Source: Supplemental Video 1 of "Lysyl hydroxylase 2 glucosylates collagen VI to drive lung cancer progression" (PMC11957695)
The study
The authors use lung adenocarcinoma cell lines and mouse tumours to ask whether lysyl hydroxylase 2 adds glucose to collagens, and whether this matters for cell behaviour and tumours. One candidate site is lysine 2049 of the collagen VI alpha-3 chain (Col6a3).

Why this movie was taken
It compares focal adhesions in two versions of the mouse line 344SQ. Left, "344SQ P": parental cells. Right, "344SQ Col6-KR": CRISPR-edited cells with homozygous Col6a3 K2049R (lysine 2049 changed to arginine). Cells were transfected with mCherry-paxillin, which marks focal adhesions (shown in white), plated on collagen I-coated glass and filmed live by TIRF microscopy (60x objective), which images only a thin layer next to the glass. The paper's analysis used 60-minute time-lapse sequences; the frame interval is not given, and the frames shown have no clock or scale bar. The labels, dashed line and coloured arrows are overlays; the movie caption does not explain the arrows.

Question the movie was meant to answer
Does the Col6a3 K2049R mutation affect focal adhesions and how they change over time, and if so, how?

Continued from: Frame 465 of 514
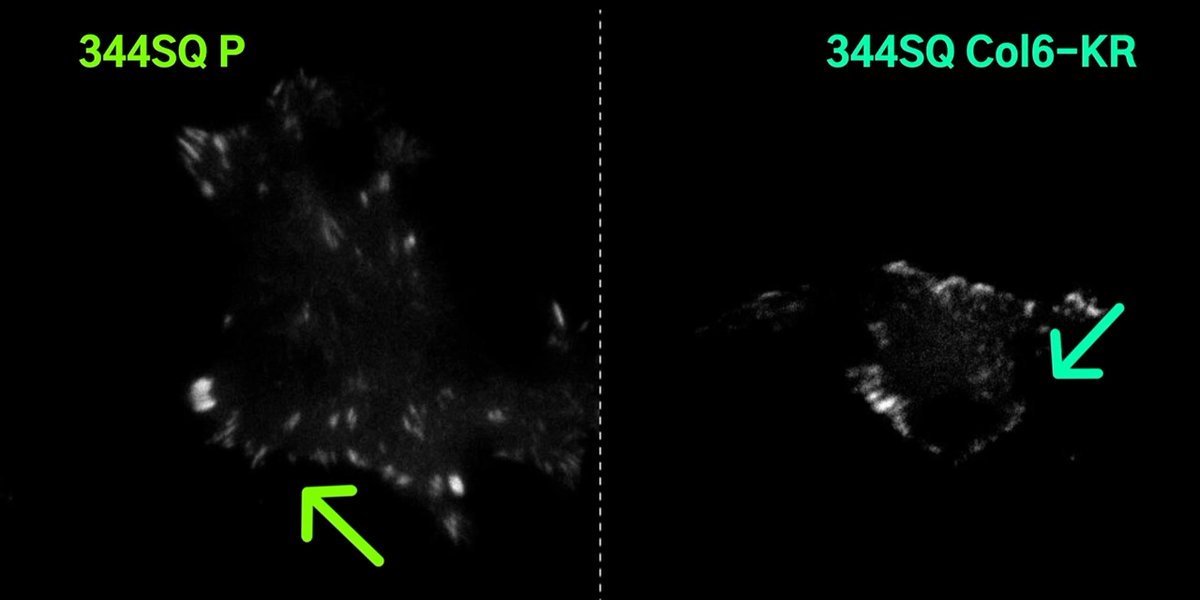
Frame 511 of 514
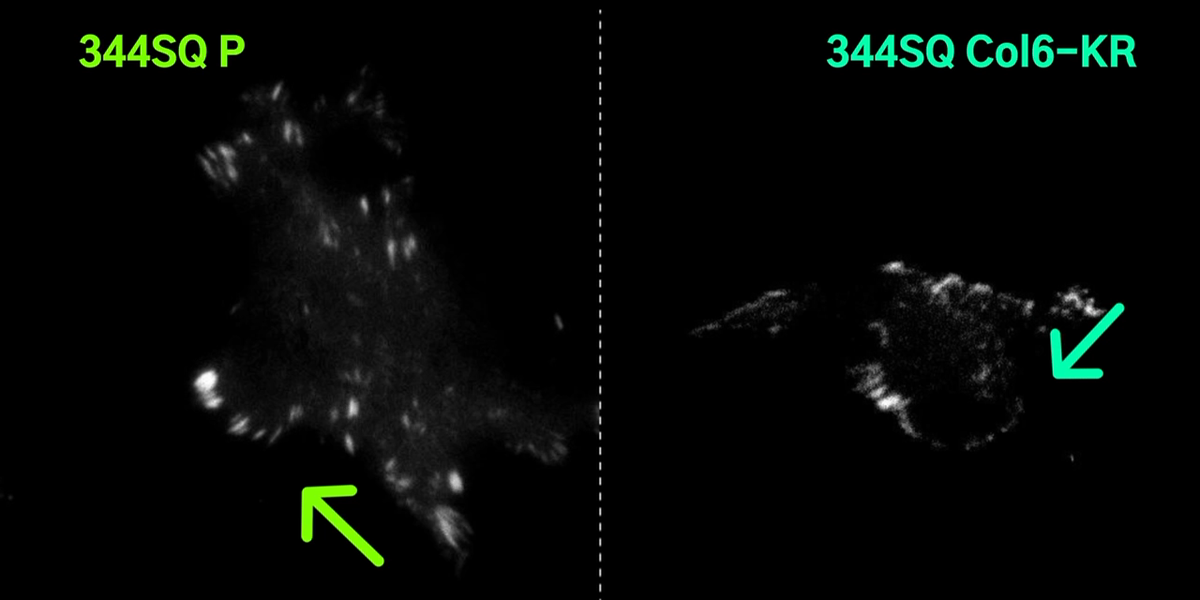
The parental cell is consolidating its newest contacts and shifting its grip toward the lower corner. The corner protrusion lengthens and its hazy contacts resolve into a fan of parallel streaks, as expected when nascent adhesions align with contractile actin bundles. Along the arrowed margin, many small contacts vanish, a few elongate and brighten, and the edge between them and the corner draws inward, so most of that recent row was short-lived. The fan-corner streaks shorten and slide inward, while haze in the upper protrusions gives way to discrete streaks. At the far end, the outlying streak dwindles. The bright flank plaque persists but divides into two lobes as it slides inward, so even this anchor is being remodelled.

The Col6-KR cell withdraws its small lower point, rounding the lower margin into a smooth arc of small contacts, and its arrowed rim fades to a thin line. The lower body ends at about three quarters of its starting width. The distal string contact brightens and joins the string while sliding inward, so the string consolidates rather than extends. The upper cluster and the contacts beyond it remain. It therefore remodels, with less edge displacement; this single pair cannot attribute that to K2049R.

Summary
Focal adhesions link collagen-bound integrins to contractile actin, and mCherry-paxillin reports where they assemble and dissolve. No clock is shown, so times are frame numbers; the file holds only about 121 distinct images, which would be about 30 s apart if it spans the paper's 60 minutes.

The parental cell begins with large, discrete plaques and a fan of streaks (frame 1). It partly gives up its arrowed margin by frame 45, then rebuilds it around a surviving plaque (87–135). Its far protrusion gains streaks through 251, then shortens as protrusion moves to the upper margin (315–365). The arrowed plaque shrinks from about 320, and fresh contacts surround it by 465, many of them short-lived. A lower-corner protrusion then forms a new fan (511). One flank plaque, starting as a small contact near 90, lasts to the end.

The Col6-KR cell starts with crowded rim patches and elongated inner-flank streaks. It adds upper-flank contacts by 135 and extends them past the arrow's shaft by 365. Its lower body contracts steadily to about three quarters of its width, carrying the inner-flank streaks and outlying string inward. Its arrowed rim does not advance, apart from a small point at its lower end (about 350–470), and finally thins.

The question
The movie answers this partly. The Col6-KR cell carries fewer adhesions (about 45 against 80), less elongated on average, in a smaller footprint. They are not clearly smaller: median areas match, and the parental cell's large plaques shrink or vanish as the movie proceeds. Adhesion positions stay occupied somewhat longer in the mutant: over 30 distinct images, chance-corrected overlap is 0.32–0.42 against 0.24–0.27 in the parental cell and 0.27–0.31 in a second parental field from the companion movie. By 60 images the mutant no longer leads. The parental cell also dissolves large plaques and builds new groups as its edges move (251, 417, 511). This is consistent with K2049R modestly slowing adhesion turnover, but does not prove it; impaired maturation is not supported, because the mutant makes long aligned streaks. One cell per genotype, unequal spreading, unknown magnification and fluctuating focus prevent attribution. Adhesion lifetimes across many cells are needed.

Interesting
First, the parental flank plaque enlarges about tenfold in area from 90 to 420, outlasts its neighbours, then shrinks and divides into two lobes while sliding inward. It may be a load-bearing anchor, or paxillin may simply accumulate as the edge compacts. The growth is clear; the cause is uncertain. Traction microscopy with paxillin photobleaching, then laser cutting of attached actin, could separate these.

Second, the Col6-KR outlying string slides steadily toward the body, and twice a new contact appears beyond its tip (about 170 and 400) and slides in too. This could be a thin process that re-anchors while contraction reels it in. I am fairly sure of the sliding, less of the faint first appearances. Membrane and myosin II markers, with mild myosin inhibition, would test it.

Third, the Col6-KR inner-flank streaks last throughout while moving inward, so persistence there is not immobility. In other cells inward sliding follows weakened integrin-paxillin coupling (PMC8007706) or raised local traction (PMC11217342). Which applies here is a guess. Imaging actin flow and secreted collagen VI together, then plating cells on wild-type or mutant matrix, would distinguish these.

